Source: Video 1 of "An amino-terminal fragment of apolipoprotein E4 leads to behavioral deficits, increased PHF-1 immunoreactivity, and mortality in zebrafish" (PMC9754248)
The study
The authors add an amino-terminal fragment (residues 1-151) of human apolipoprotein E4, or the matching E3 fragment, to the medium of wild-type zebrafish embryos from 24 hours post-fertilization (hpf), and test what this does to survival, development, brain tissue and behaviour.

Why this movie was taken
It is a raw recording from the touch-evoked movement response (TEMR) test. The caption calls the fish a representative wild-type; it appears to be the untreated control for comparison with fragment-treated larvae. In this test one larva, at 72 hpf, is placed in a 14 x 14 mm round glass-bottom dish of E3 medium, left for 2 minutes to acclimate, then tapped lightly with a blunt probe every 15 s after the recording starts. It is filmed with a Moticam camera and an LED ring light; there is no fluorescent marker. Recordings are described as two minutes long, but it is not certain that this file covers the full two minutes or plays in real time. Single view; no printed clock or scale bar.

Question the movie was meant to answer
Does the larva move when touched, how often, and how far and for how long?

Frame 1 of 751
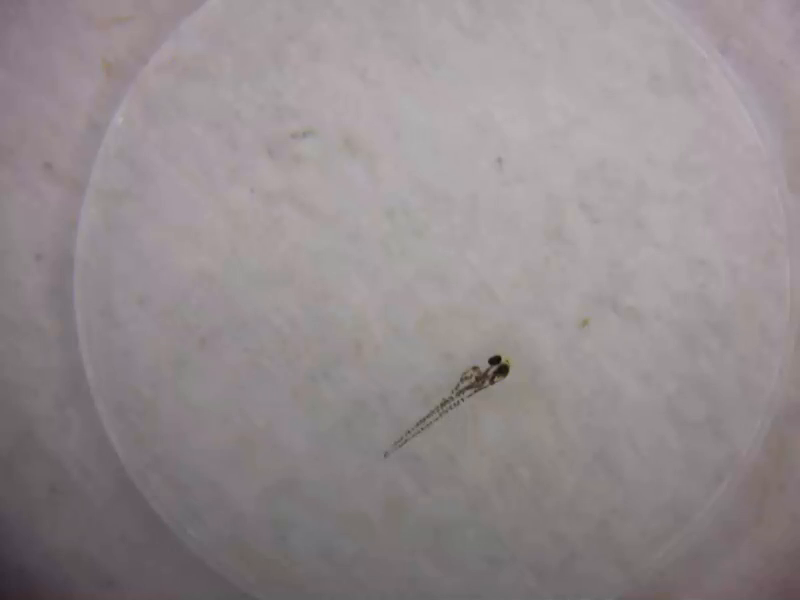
The system is a zebrafish larva about three days old, and the test probes the short circuit that turns touch into escape. From other work, Rohon-Beard neurons sense touch on the trunk and tail, and trigeminal neurons sense it on the head. They excite spinal interneurons and hindbrain reticulospinal cells, including the Mauthner pair. Motor neurons on one side then fire together while crossed inhibition silences the other, bending the body into a C. Alternating left-right contractions of the trunk muscle follow and drive swimming. A tap therefore tests sensation, central conduction, neuromuscular transmission and muscle at once, and an untreated fish gives the baseline against which ApoE-fragment-treated larvae can be judged.

For now the larva is at rest: its body axis is straight from head to tail tip, and no probe is in view, though one frame cannot exclude slow drifting. Development looks normal at this resolution, with two densely pigmented eyes, melanophores lining the trunk and tail, and a length of about 3 mm if the circular wall is the 14 mm well. Both eyes and two pigment rows show together, so the fish is probably rolled slightly, as is common before the swim bladder inflates. Melanin supplies nearly all the contrast; neurons and muscle can be judged only through movement.

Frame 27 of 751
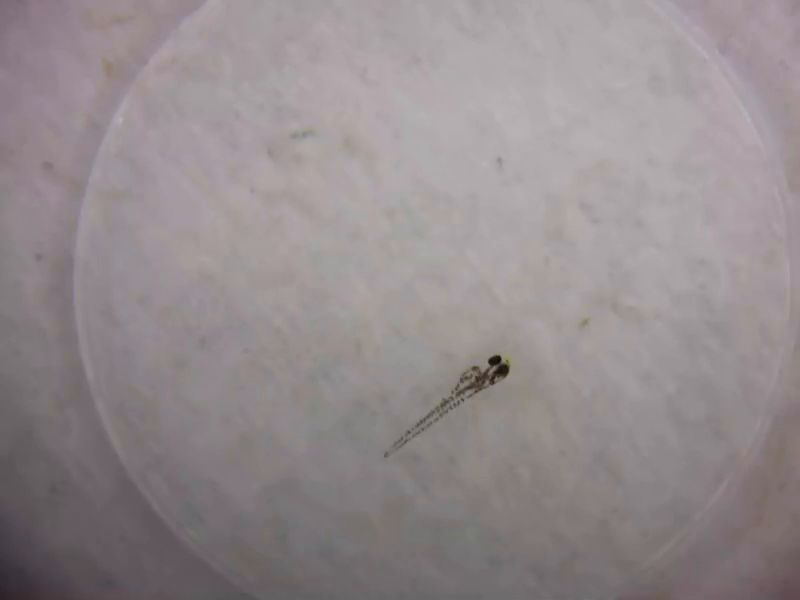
The larva stays at rest: head, trunk and tail tip hold the same place and angle throughout, and no probe has entered. This settles the doubt left by the first frame, since the fish is neither drifting nor swimming slowly. Its spinal motor circuits are therefore producing no visible trunk contraction. In other work, larvae of this age spend most of their time inactive, with only occasional spontaneous swims, because the spinal locomotor network usually waits for descending or sensory drive. The stillness is thus expected before a tap and is no sign of weakness. It gives a clean baseline, so a bend that coincides with contact could be credited to touch with more confidence. Heartbeat and small fin movements cannot be judged at this magnification.

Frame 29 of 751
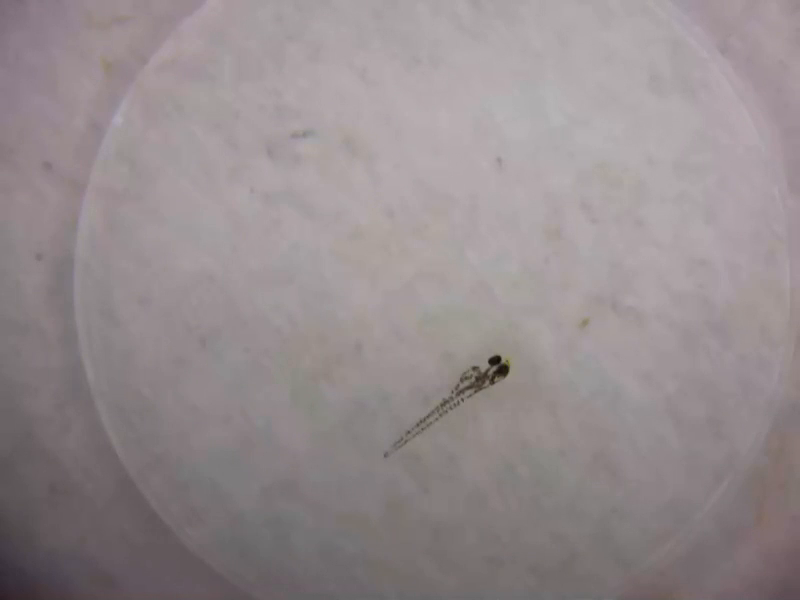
The larva is still at rest, and its touch-escape circuit has not visibly been engaged. Eyes, trunk and tail tip keep the same positions and the body axis stays straight, with no bend to either side and no probe near the fish. The faint mottling that shifts across the dish is video compression, so it is not evidence of water flow or an approaching tool.

Only two frames have passed, so this adds little to the resting baseline. An escape bend in larvae of this age is known to develop within about ten milliseconds of contact and could fall between frames, but the swim that normally follows would leave the fish displaced or turned. Its unchanged place and heading make a missed escape unlikely. The stillness says nothing yet about touch sensitivity, because no stimulus has been seen.

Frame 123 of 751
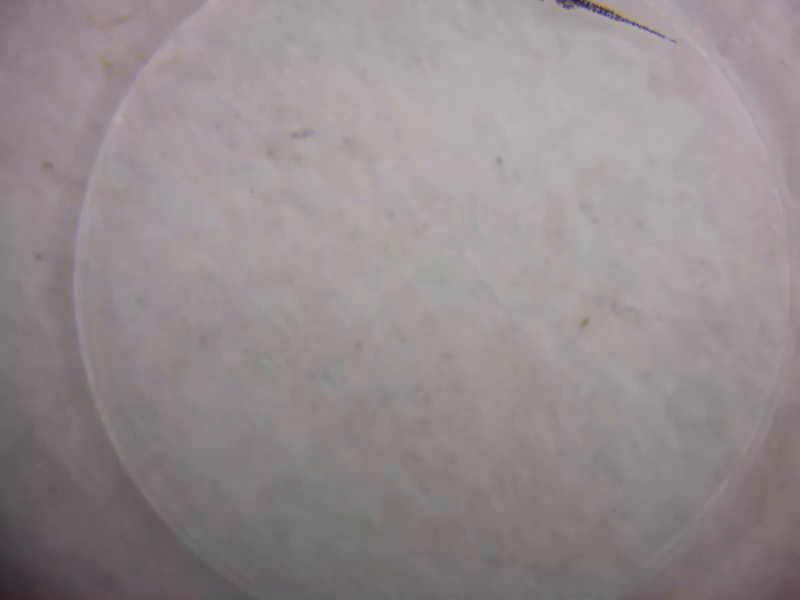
The larva's escape system has now fired: between frames 101 and 107 the fish leaves its resting place, sweeps along the side of the well and reaches the far wall, its head end out of view. It had stayed still while the probe passed within about 0.5 mm of its tail in overhead view at frame 91, before any ripple showed, so the approach alone did not trigger swimming. By frame 99 a ring at the tip shows the probe meeting the water. At frame 101 the fish is still straight; by frame 103, with the tip at the trunk's former place, it is a compact blur far shorter than the resting body. That fits a strong first bend, though the blur hides its shape and side. Contact itself is not resolved, but touch is the likeliest trigger, probably through Rohon-Beard neurons of the trunk or tail. Water movement sensed by lateral-line hair cells could contribute.

The path through the blurred position at frame 105 is at least 11 mm, well over three body lengths, which needs repeated trunk contractions and not one reflex twitch. Its heading has also changed by over 90 degrees. The tail is still curved at frame 107 and straight by frame 109, then the fish stays in place, so motor drive stops abruptly, though resting against the wall could also have bent the tail.

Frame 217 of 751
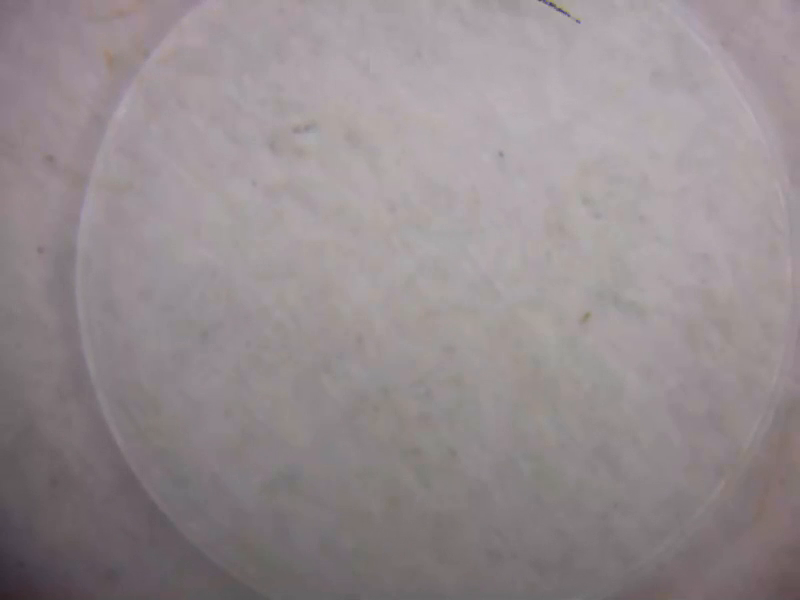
The larva answers a second approach of the probe, so its touch-escape pathway is ready to fire again soon after the first swim. It holds still at the wall while the probe enters and closes in (frames 139-149). By frame 151 the probe tip reaches the trunk, and by frame 153 it overlaps the tail, which has shifted about 0.4 mm in the direction the probe was travelling while staying straight. The same pivot brings both eyes to the edge of the view, so this first displacement is probably a push. The head is further along at frame 155, and by frame 157 the larva has left the field, before the probe has been withdrawn from the well. Contact is better supported here than the first time, and its position makes Rohon-Beard neurons the probable sensors, exciting spinal and hindbrain escape neurons. In other work, stimuli from behind tend to drive forward swimming with less turning than stimuli from the front (PMC4904276).

The tail tip reappears by frame 215, about 2 mm from its earlier place and on a similar heading, with no probe in view. That return means it moved again, perhaps in a spontaneous or delayed swim bout, or by drifting. Because the path lay outside the field, neither swim distance nor duration can be measured.

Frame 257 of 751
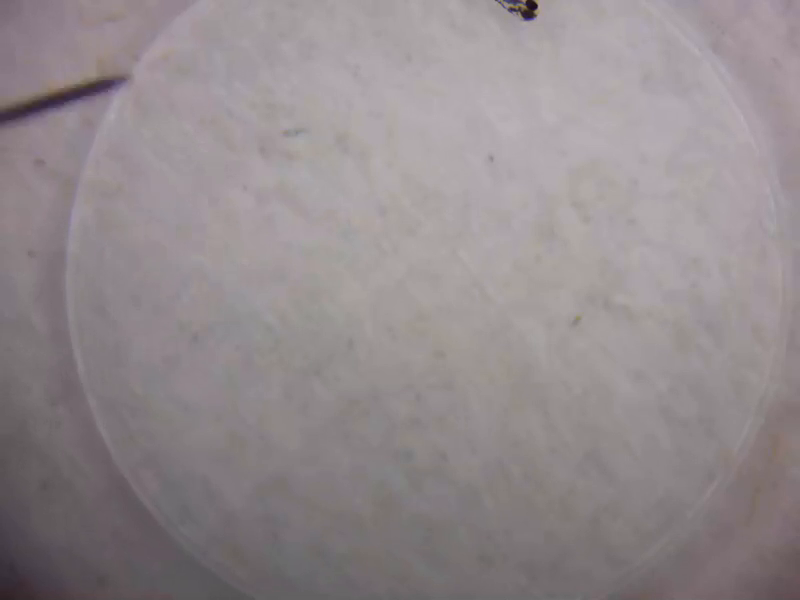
The larva swims along the wall, reverses and then settles. Its tail tip is quiet through frame 219. At frame 221 the tail has swung about a millimetre into view, and by frame 223 it is about 3 mm further along the wall and blurred into two positions, so the tail is probably beating and trunk muscle is driving a swim. By frame 225 the head points into the view from near the original place, so the heading has reversed by roughly 180 degrees. Passive drift could not do this so quickly. A strong one-sided trunk contraction is more plausible for the turn itself, which falls between frames, with motor neurons on one side active while the other is inhibited, perhaps through Mauthner and related reticulospinal cells.

The trigger is uncertain. At frame 225 the probe is in the well, on the side toward which the fish had just been travelling, and it is gone by frame 227. The fish may therefore have turned away from an unseen tap or from the probe's flow. The swim was already under way at frame 221 with no probe in view, so a spontaneous start is also possible.

The head edges forward by frame 231, then holds its place; its small shift matches movement of the dish. Motor drive has therefore subsided. By frame 257 the probe returns, still about 8 mm away, and no new response is visible.

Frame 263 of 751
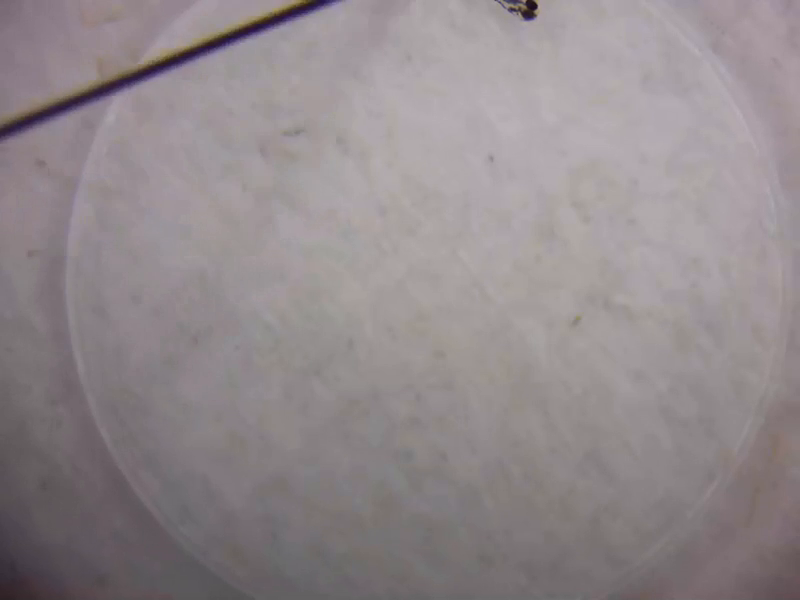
The larva holds still while the probe sweeps through the well, so its escape circuit remains below threshold: both eyes and the visible front of the trunk keep their place and heading. This again suggests that a nearby moving object is not enough to drive a swim. That fits the first approach and makes contact the better explanation for the earlier escapes. In other work, visually evoked startle is only emerging at about three days, so weak responsiveness to a moving shape would be expected. The test of water-flow sensing is weaker, because the blurred probe may have been above the water at first.

By frame 263 the probe is sharper, probably lowered toward the fish's level, and its tip has passed out of view on the side where the trunk and tail lie. A tap may be imminent or just delivered to Rohon-Beard endings there. With contact unseen, the still head cannot yet be scored as a failed response.

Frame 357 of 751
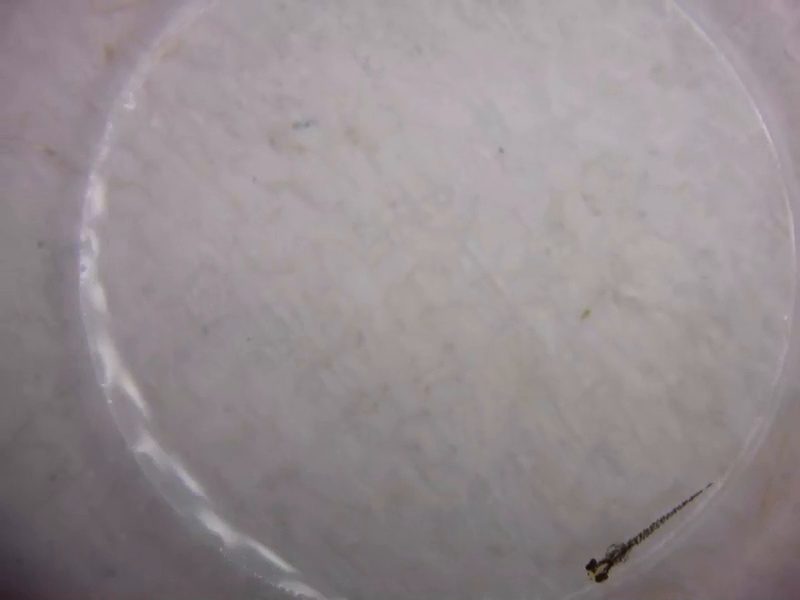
The larva answers this approach with its clearest escape so far, so its touch circuit still drives a strong swim after the earlier responses. The head stays still through frame 267, so the stillness at frame 263 was not a failed response. Between frames 267 and 271 the fish crosses the well, carrying its head about 11 mm, nearly four body lengths, and further along the curved route it takes beside the wall. Contact is unseen, but a tap on the hidden trunk or tail, sensed by Rohon-Beard neurons, is likely. At frame 269 the fish is a sinuous streak with bends to both sides, which supports alternating left-right contractions after the first bend. At frame 271 the tail is still curved, and by frame 273 the body is straight. The swim network has thus stopped abruptly and did not wind down slowly. Its heading is now roughly 90 degrees different, by active turning or deflection at the wall.

The larva then rests along the wall, and its small shifts match those of the dish, which is nudged several times from about frame 301. Bright meniscus reflections that build up from about frame 345 show that the lighting or water surface has also changed. None of this restarts swimming. Both eyes lie evenly about the midline, suggesting an upright posture, probably held by vestibular reflexes.

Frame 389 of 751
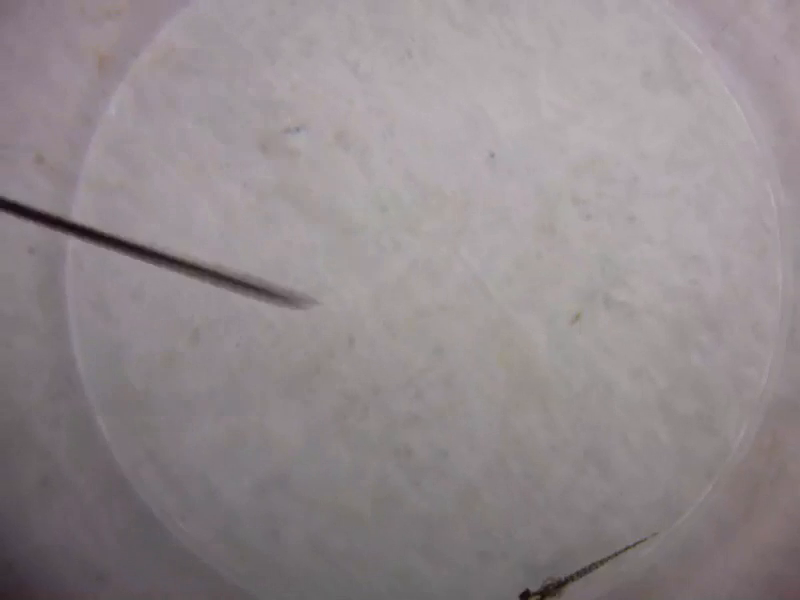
The larva changes place with no probe in view, but this move is probably not a touch response and may not be a swim at all. It lies still against the wall through frame 379; at frame 381 it is about 1.3 mm further forward relative to the well, nearly half a body length, straight and sharply imaged, and it then stays put. Its heading turns only about 10 degrees, following the wall.

In the same two frames the dish itself jumps by about half a millimetre and the bright meniscus reflections vanish, so the preparation was being handled. A jolt or sudden flow could have carried the fish passively, or stimulated lateral-line and inner-ear hair cells and evoked a short swim. A cut in the recording at this point would look the same. A brief spontaneous bout, with a few gentle left-right trunk contractions from the spinal swim network, remains possible, but its timing with the disturbance makes it the weaker reading.

By frame 389 the probe has returned, its tip still about 7 mm away, and the larva holds its new place, again unmoved by an approach alone.

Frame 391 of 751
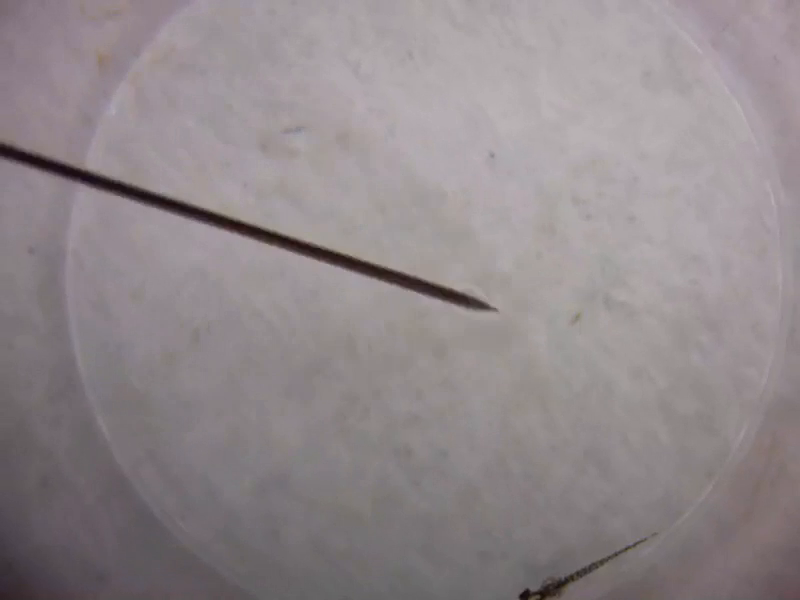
The larva stays at rest as the probe closes in, so its escape circuit is still below threshold. The visible part of the head, the trunk and the tail tip keep their place and heading, with no bend to either side, while the probe tip advances about 3.5 mm to within roughly 5.5 mm of the body. The tip is now sharper and has a faint rim around it, so it has probably slowed and may just be touching the water. If so, any ripple reaching the lateral-line hair cells has not yet evoked a swim, but two frames is too short to rule out a delayed response.

This adds a little to the evidence that approach alone is a weak trigger. No contact has occurred, so the stillness is a pre-stimulus baseline and not a failed response. The trunk and tail are in view this time, so a tap there, and any bend it evokes, may be seen directly.

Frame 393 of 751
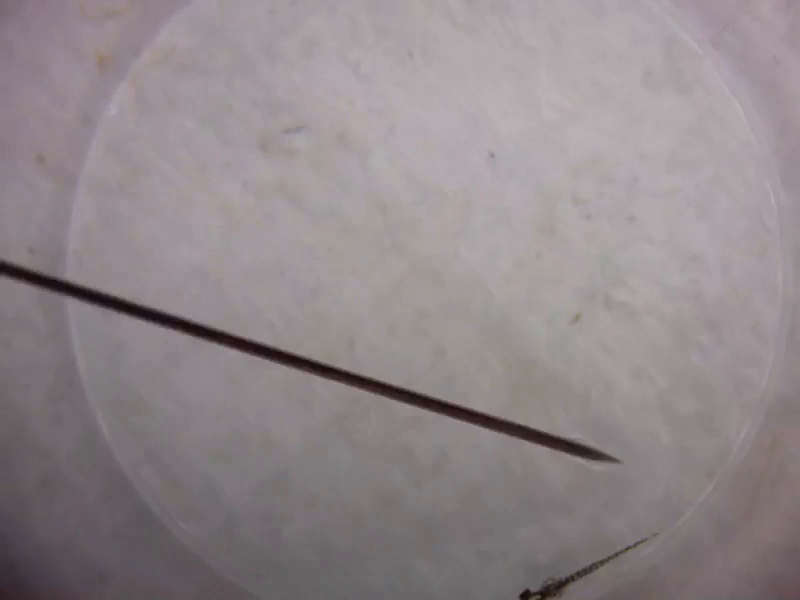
The larva remains at rest while the probe comes within about 1.6 mm of its tail tip, so its touch-escape circuit is still below threshold at close range. Trunk, tail and the visible part of the head keep their place and heading, with no bend toward or away from the tool, although the probe has advanced nearly 4 mm since frame 391. A clear gap still separates probe and fish, so Rohon-Beard endings in the tail skin have probably not been touched.

The larva held still at a similar distance before its first escape, which again points to contact, or something very near it, as the effective trigger. If the tip is already underwater, its motion should push water past the tail and could stimulate lateral-line hair cells there, but any such input has evoked no visible swim in this very short interval. The probe's depth is unknown, so this is only a weak test of flow sensing, and the stillness is not a failed touch response.

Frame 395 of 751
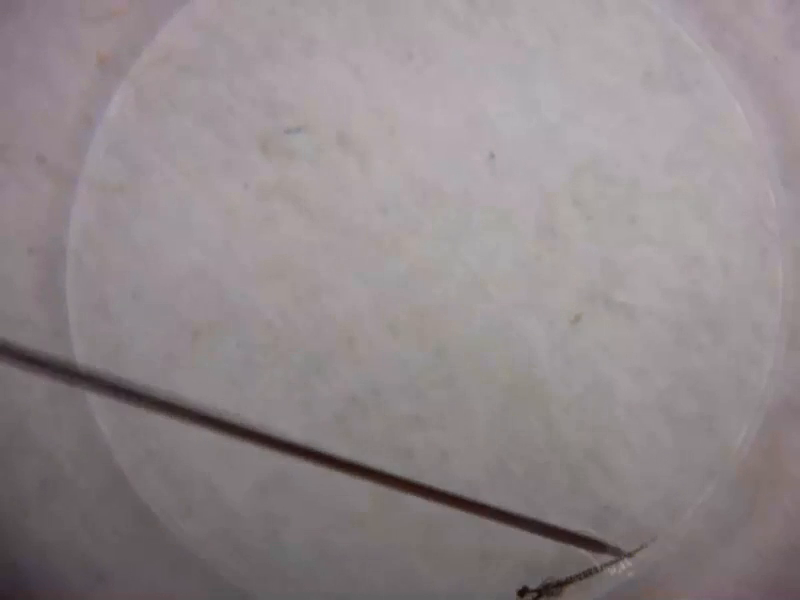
The probe now reaches the larva's tail, so this is the best-placed stimulus so far for Rohon-Beard endings in the tail skin, though no escape is visible yet. The tip has closed the remaining gap and overlaps the tail roughly 0.6 mm from its end. That part of the tail has shifted about 0.1 mm in the direction the probe was travelling, while the head stays almost in place. A light push explains this better than an active bend, because an early C-bend should curve the trunk strongly. New glints at the tip suggest that the probe is disturbing the water surface, so flow could have moved the tail without firm contact, and the overhead view cannot exclude a tip slightly above the fish.

In other work, an escape starts within tens of milliseconds of touch. The still trunk therefore probably means that contact is only just beginning or remains too weak, and it should not yet be scored as a failed response.

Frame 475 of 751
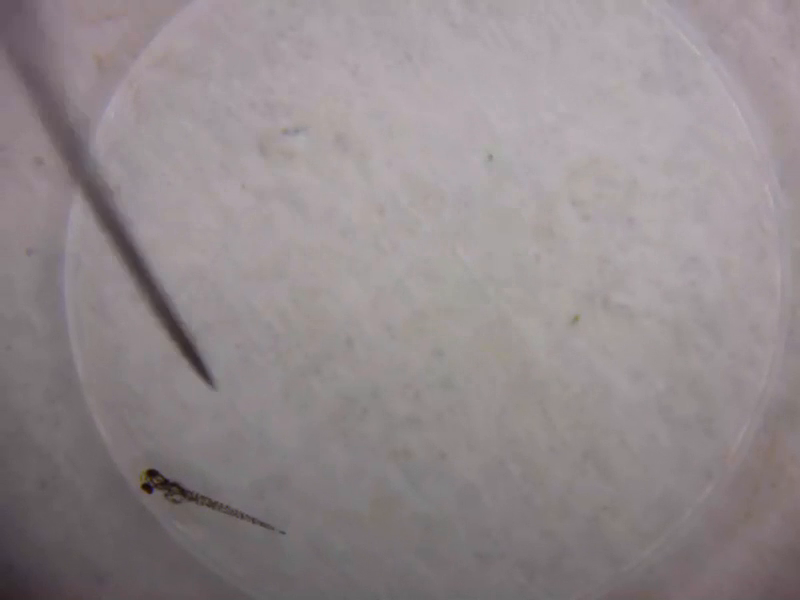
The larva escapes from the tail stimulus, so the stillness at frame 395 was the moment before the response and not a failure. It is gone from its place by frame 397, while the probe still lies there, and by frame 399 it is at the far side of the well, away from where the probe touched, its head having travelled about 7.7 mm, or roughly 2.6 body lengths. This is the best-supported touch response so far, because the probe overlapped the tail just beforehand. Rohon-Beard endings are the likely sensors, exciting spinal and descending swim pathways, though water flow remains possible.

Its heading differs by only about 45 degrees, which fits the mainly forward swimming expected from a stimulus behind (PMC4904276), although the wall may have steered it. The tail is still clearly bent to one side at frame 399, evidence of active trunk contraction, although the earlier propulsive beats fall between frames.

By frame 401 the larva is straight and still with its head at the wall, so motor drive has ended within about six frames of contact. The wall may have cut the swim short, making distance a minimum measure of capacity. At frame 475 the probe returns, about 2 mm from the trunk in this view, again without a visible response.

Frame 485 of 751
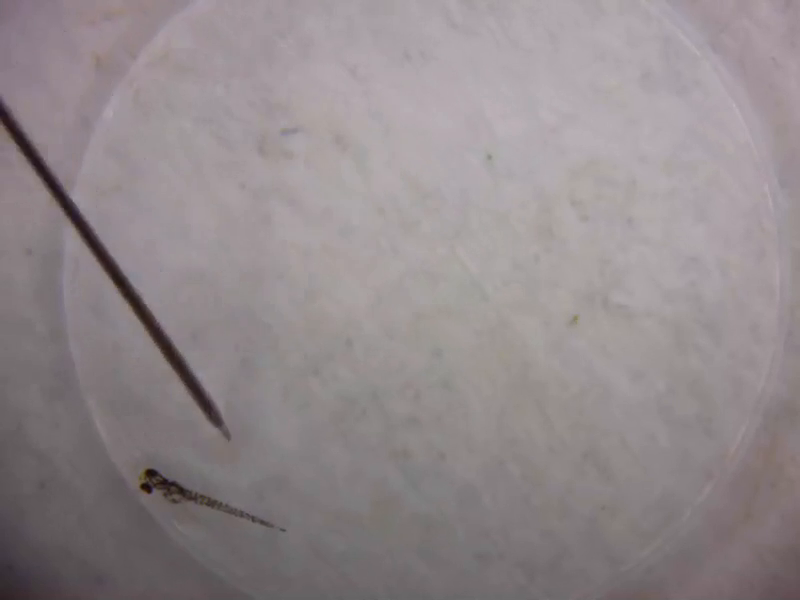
The larva stays at rest with its escape circuit below threshold while the probe hovers beside it. The tip first backs off to about 3.3 mm from the trunk at frame 480, then moves in quickly to about 1.3 mm by frame 485, in overhead view. Eyes, trunk and tail tip keep their place and heading throughout, with no bend. A clear gap remains, so Rohon-Beard endings have probably not been touched, and this is still a pre-stimulus baseline rather than a failed response.

The tip now has a faint pale rim, so it may have entered the water. Any flow it makes could reach lateral-line hair cells along the flank, but no swim has followed yet. The stillness cannot be read as habituation or fatigue, because the larva also held still before earlier escapes. The probe is heading for the mid-trunk, so a tap there would test a different skin region from the last, tail-directed stimulus.

